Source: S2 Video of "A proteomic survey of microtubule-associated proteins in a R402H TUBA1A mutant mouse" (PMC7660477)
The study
The authors made a conditional mouse carrying R402H, a mutation in the alpha-tubulin gene Tuba1a that is found in people with lissencephaly. Cre recombinase swaps the normal last exon for the mutant one. They examine brain development, the proteins found with microtubules, and transport inside neurons.

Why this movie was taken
It is the mutant half of a pair with S1 Video (R402H/R402H without Cre, the control). It shows a living primary cortical neuron from an E18.5 R402H/R402H; Emx1-cre embryo, after 3 days in culture. Lysotracker dye labels lysosomes, shown in grey. Single panel, spinning disc microscope, 63x water objective; one frame every 0.5 s for 3 min (played at 20 frames per second). Scale bar 10 µm. The authors followed lysosomes in the axon, which they took to be the longest process; retrograde means towards the cell body. Imaging was blinded to genotype.

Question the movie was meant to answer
How do lysosomes move along the axon of a neuron expressing the R402H mutation, in which directions, how fast and how far?

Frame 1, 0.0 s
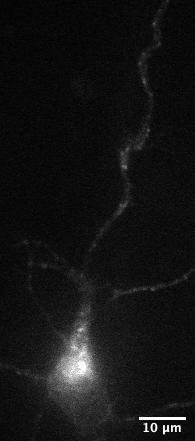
This cortical neuron moves its lysosomes along microtubules built partly from mutant alpha-tubulin, since Emx1-cre has switched Tuba1a to R402H in the cortical excitatory lineage. Lysotracker is a weak base that becomes trapped in acidic compartments, so it marks lysosomes and also acidic late endosomes. In axons generally, microtubules point their plus ends outward: kinesins carry these organelles toward the tip, and dynein brings them back to the cell body, where degradation is most active. R402 lies on the outer microtubule surface where motors bind, and yeast work suggests that changing it weakens dynein activity. The movie therefore tests whether retrograde runs still occur, and how fast and far they go.

At the start, the neuron is polarised, with a tapering cell body, several finer neurites, and a long winding process that runs more than 50 µm before leaving the field, probably the axon. Most acidic organelles are packed in the cell body, forming a dense cluster beside the base of the tapering process, with separate puncta extending into it. Such clustering is usual around the microtubule-organising centre and Golgi. The long process holds only small, faint puncta, some grouped at its bends. Lysosomes have thus entered the neurites, but one frame cannot show which are moving.

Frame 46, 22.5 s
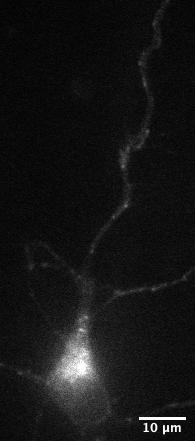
Retrograde transport is working in this R402H neuron. A lysosome leaves the site just cell-body-side of the sharp kink at about 6.5 s and runs inward at roughly 1.4 µm/s, passing the lower bend at 12 s. It stalls for about 3.5 s at 16-19.5 s, then resumes near its former speed. By 22.5 s it has covered about 20 µm and is passing a small stationary lysosome. That pace and persistence fit a motor-driven run, probably by dynein if the process is an axon. Restarting at the same speed suggests a brief motor detachment or tug-of-war rather than a lasting loss of drive. Crossing the bend without slowing suggests that microtubule tracks continue through it.

A second lysosome sets out from the lower bend at about 16 s and travels inward behind the first, at only about 0.5 µm/s. Other lysosomes stay put at the kink, the lower bend and in the tapering base, so movement is mixed with long pauses, common in neurons. The cell-body cluster holds its position. These runs show that the mutation does not abolish retrograde movement, but cannot reveal a milder defect.

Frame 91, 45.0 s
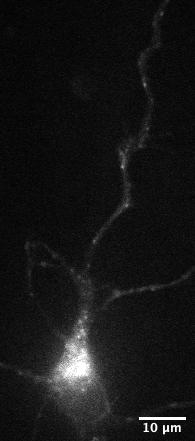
The neuron brings two lysosomes toward the cell body, one fast and one hesitant. The leading one continues at about 1.3 µm/s and by 28 s reaches the thickened proximal part of the process, where a thin side neurite leaves. It waits there until 34 s, moves about 5 µm farther in by 38 s, and then merges with the brighter background. In all it has travelled about 30 µm. A branch point may hold cargo up while motors switch tracks, which is a guess.

The second lysosome creeps at about 0.2 µm/s until 36 s, then speeds up to roughly 0.8-0.9 µm/s. It passes a stationary lysosome at about 39-40 s without stopping and is some 4 µm beyond it at 44 s. Such a switch is better explained by motor pulling, probably dynein, than by diffusion. The slow stretch could reflect few engaged motors, opposing kinesins, crowding or weakened dynein on R402H microtubules; one cell cannot separate these.

Lysosomes at the kink, the lower bend and farther out stay put, suggesting tethering or inactive motors. The cell-body cluster stays at the base of the taper as it slowly brightens; nothing shows new lysosomes forming.

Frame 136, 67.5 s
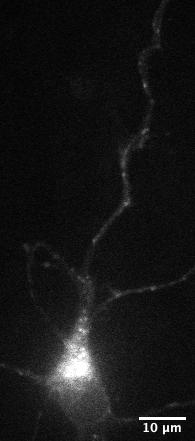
The R402H neuron makes its fastest and longest inward run yet, and also shows a reversal. A lysosome enters from the far end of the process at about 53 s and moves inward almost without stopping, averaging about 2 µm/s and reaching about 2.5 µm/s after 60 s. By 67.5 s it has covered about 30 µm, passing several parked lysosomes on its way to the outer side of the kink. This is quick but within dynein's range, so R402H microtubules can support rapid transport.

Nearer the cell body, the lysosome that moved in hesitantly during the previous interval stops at 48 s, turns back outward for about 4 µm until 59 s, then comes in again by 66 s. A smooth reversal like this suggests that kinesin and dynein ride the same organelle and alternate in control. In the outer process, another lysosome that came in from the far end pauses at 47-57 s, then creeps inward.

The punctum between the lower bend and the cell body and the one at the bend stay fixed, as do most in the tapering base. The one just inside the kink drifts inward at only about 0.1 µm/s. Pauses and reversals occur in normal neurons too, so they cannot by themselves be blamed on the mutation.

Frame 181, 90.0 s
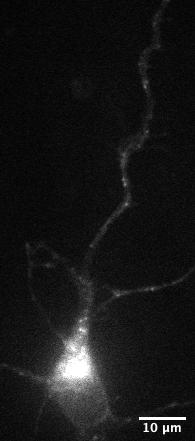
The R402H neuron completes its fast retrograde run, and the lysosome then parks. As it turns through the kink at about 69-70 s it drops from about 2.5 to about 1 µm/s, stopping by 78 s about 4 µm short of the lower bend. It has come about 45 µm since entering the field. It settles within 2 µm of another parked lysosome, which had itself been drifting slowly inward. Dynein is the likely motor if this is the axon. The slowdown could mean motors detaching, kinesin pulling back, bent tracks or crowding.

A second lysosome works its way in along the outer process. It creeps to 74 s, reverses outward by nearly 3 µm until 77 s, then turns inward and from about 85 s runs at 1-2 µm/s up to the long-stationary outer one. Closer to the cell body, the lysosome that reversed earlier moves in again at 73-78 s and parks in the thickened proximal part.

The punctum parked inward of the lower bend holds until 86 s and has moved about 1 µm inward by 90 s. The lower-bend and tapering-base lysosomes stay. A bright patch on one shoulder of the cell body, where a thin neurite joins, stays in place while it brightens gradually along with the cell body.

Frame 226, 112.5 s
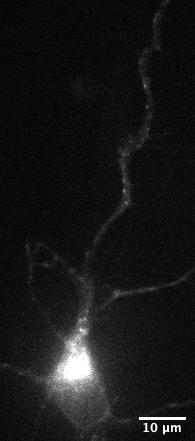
A lysosome that ran in from the outer process passes the long-stationary one at about 91 s, and the R402H neuron then moves it at a crawl. It covers about 5 µm by 112.5 s, averaging roughly 0.25 µm/s, against 1-2 µm/s just before. The same organelle on the same process thus changes speed several-fold, which points to how many motors are engaged, a tether or local crowding rather than a fixed property of the tracks. The slowdown begins where it meets the parked lysosome, though earlier travellers passed that spot freely.

A faint lysosome also runs inward at about 2 µm/s over the 10 µm beyond the stationary one, at 93.5-98 s, and is then lost. Inward of the lower bend, the lysosome that began moving at 86 s advances in small steps and parks again by about 100 s, some 3 µm from its old site.

The lysosome parked just outside the lower bend only jiggles by about 1 µm, and those at the bend and in the tapering base stay. The shoulder patch of the cell body remains in place. With the cell body growing brighter, its edge against the main cluster is less clear, so regrouping cannot be judged from it.

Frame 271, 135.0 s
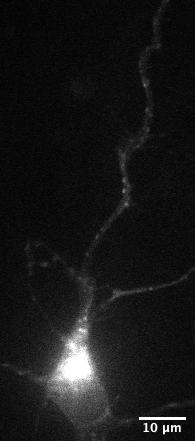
One small lysosome makes a clear inward run in this R402H neuron while the others hold still. It is faint, but from about 120 s it can be followed from the lower bend toward the cell body at close to 2 µm/s. It slows after about 126 s and fades near the thickened proximal part soon after 130 s, having come some 15 µm. It passes a parked lysosome on the way. Dynein-driven delivery therefore still occurs, and faint carriers may be undercounted because bright parked lysosomes dominate the process.

In the outer process, the creeping lysosome comes to rest by about 115 s and stays there through 135 s, still distinct, 6 µm from the stationary one it passed. The outermost stationary lysosome, the one at the lower bend and those just before it keep their places. A full stop after a long slow stretch fits a tether or loss of motor engagement.

Near the cell body, a close pair of lysosomes in the tapering base and another pair farther up shift by less than about 1 µm. Short-range jostling like this fits tethering, crowding or brief opposing motor pulls. Long pauses dominate here, but that alone does not separate mutant from normal transport.

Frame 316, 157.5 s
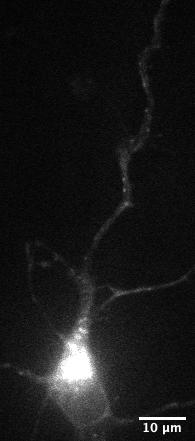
The R402H neuron makes no long lysosome run that I can follow over this interval. In the long process, the outer stationary lysosome and the one that crept up to 115 s both stay where they were, as do the lysosomes at the lower bend, just before it and farther inward. The one exception is a faint lysosome on the outer side of the kink, which moves about 2 µm inward at 148-153 s. Such complete stops in organelles that earlier moved suggest motors disengaging or tethers forming, though nothing here reports which.

The tapering base still shows short-range rearrangement. Its paired puncta shift slightly, and from about 146 s another acidic punctum becomes distinct between them and the shoulder patch, still present at 157.5 s. It could be a lysosome that moved a micrometre or so out of the crowded cluster, or one coming into focus; a punctum was also seen near there at 25-45 s. The whole cell body keeps brightening, so the patch and the cluster run together and regrouping cannot be judged. The earlier fast runs show that the tracks can support transport, so these pauses need not mean lost motor function.

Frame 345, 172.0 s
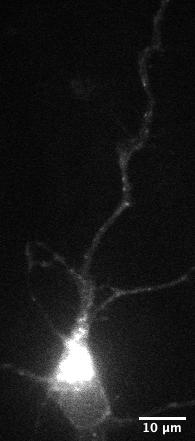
The R402H neuron keeps its lysosomes mostly parked, and I can follow no sustained run in either direction. The outer stationary lysosome stays at its site, as do those at the lower bend and just before it, consistent with tethering or idle or balanced motors. Two parked lysosomes shift by only about 1 µm: the one in the outer process edges inward, and the one farthest inward of the lower bend edges outward after 160 s. Movements this small do not show a net direction.

In the tapering base, the paired puncta and the newer one beside them shift by less than about 1 µm. At 172 s the cell body and the thickened proximal process brighten together, probably a focus change, so the merging of the shoulder patch with the cluster is not evidence of regrouping.

Over the movie so far, every long run was inward. Runs of roughly 15-45 µm reached 1-2.5 µm/s, with slow creeps and pauses between them, and outward movement was limited to reversals of about 3-4 µm. Retrograde transport therefore survives in this mutant neuron; whether it is slower or shorter needs the control and many more cells.

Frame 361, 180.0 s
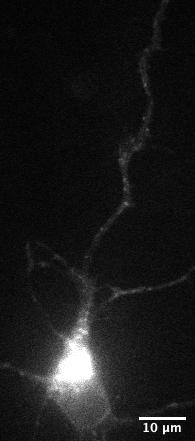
The R402H neuron shows no sustained lysosome run in these last 8 s. In the long process, lysosomes at the lower bend, just before it and at the outer stationary site keep their places at about the same brightness, so tethering or idle or balanced motors still explain them best. Two lysosomes rest inward of the lower bend. The farther one has been parked there since about 100 s. The nearer one has grown distinct only over the last 20 s, with no run leading to it, so it probably rose into focus or gained dye.

In the tapering base, the puncta nearest the cell body and the pair farther up the taper persist, with shifts below about 1 µm. The brief brightening of the cell body has passed by about 174 s, as expected for a focus change. The main cluster and the shoulder patch now run together because the cell body has grown so bright, so their outline says little about where lysosomes are.

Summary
This R402H cortical neuron packs most of its acidic organelles beside the base of its tapering process, and carries a few along a long process that is probably its axon. In axons generally, dynein carries lysosomes inward on microtubules and kinesins carry them outward. Here, at least four lysosomes made long inward journeys. One ran about 30 µm at 6.5-38 s, moving at about 1.4 µm/s between two pauses. A second left the lower bend at 16 s, moved at 0.2-0.9 µm/s, turned back outward for 4 µm at 48-59 s, then came in again and parked near the cell body by 78 s. The fastest entered at 53 s, travelled about 45 µm at up to 2.5 µm/s, slowed at the kink and parked short of the lower bend by 78 s. Another came in from the outer process, reversed briefly, ran at 1-2 µm/s to 91 s, crept at 0.25 µm/s and stopped by 115 s. Fainter lysosomes ran inward at 93.5-98 s and 120-130 s. No run longer than about 2 µm could be followed after about 135 s. Many lysosomes stayed put throughout, probably tethered or with idle or opposed motors. The cell-body cluster kept its position while its signal strengthened.

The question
For this one neuron, the movie answers it well. Lysosomes move mainly inward, in runs of about 10-45 µm at 1-2.5 µm/s, broken by pauses and creeping at 0.2-0.5 µm/s. The best evidence is 6.5-38, 53-78 and 85-115 s. Outward movement appeared only as reversals of about 3-4 µm, at 48-59 and 74-77 s; faint outward carriers could be missed. The control neuron in S1 looks similar: about five long inward runs averaging 1.1-1.5 µm/s over 20-54 µm, short outward reversals and many parked lysosomes. Retrograde movement therefore survives the mutation, and this pair shows no obvious slowing. One cell of each genotype cannot exclude a milder change in speed, run length or pausing. The axon's identity is also assumed.

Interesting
1. The cell-body signal rises steadily from 0 to 180 s while the signal of the long process hardly changes. The control cell body roughly doubles in the same way, so the mutation is an unlikely cause. Continuing dye uptake is probable; light stress or focus drift is possible. Moderate confidence; test with reduced illumination, a dye-uptake time course and dye-free LAMP1 imaging.

2. A single lysosome can change speed up to about tenfold. Travellers stopped or turned near the branch point at the proximal process, beside parked lysosomes or after the kink, yet others passed bends and parked lysosomes at full speed. Local tethers, crowding or microtubule ends might act only on some organelles, or motor number may fluctuate. The variation is certain, its cause is not. Test by imaging lysosomes with EB3 and ER markers, and by inhibiting dynein.

3. The neurite beside the taper has a widened end that sends two fine extensions toward the tapering process, both already visible by about 30 s. They become clearer later, and a third short projection appears below them. It may be a growth cone touching the neighbouring process, or a fixed branch coming into focus. Low confidence; test with membrane and actin labels in volume imaging.

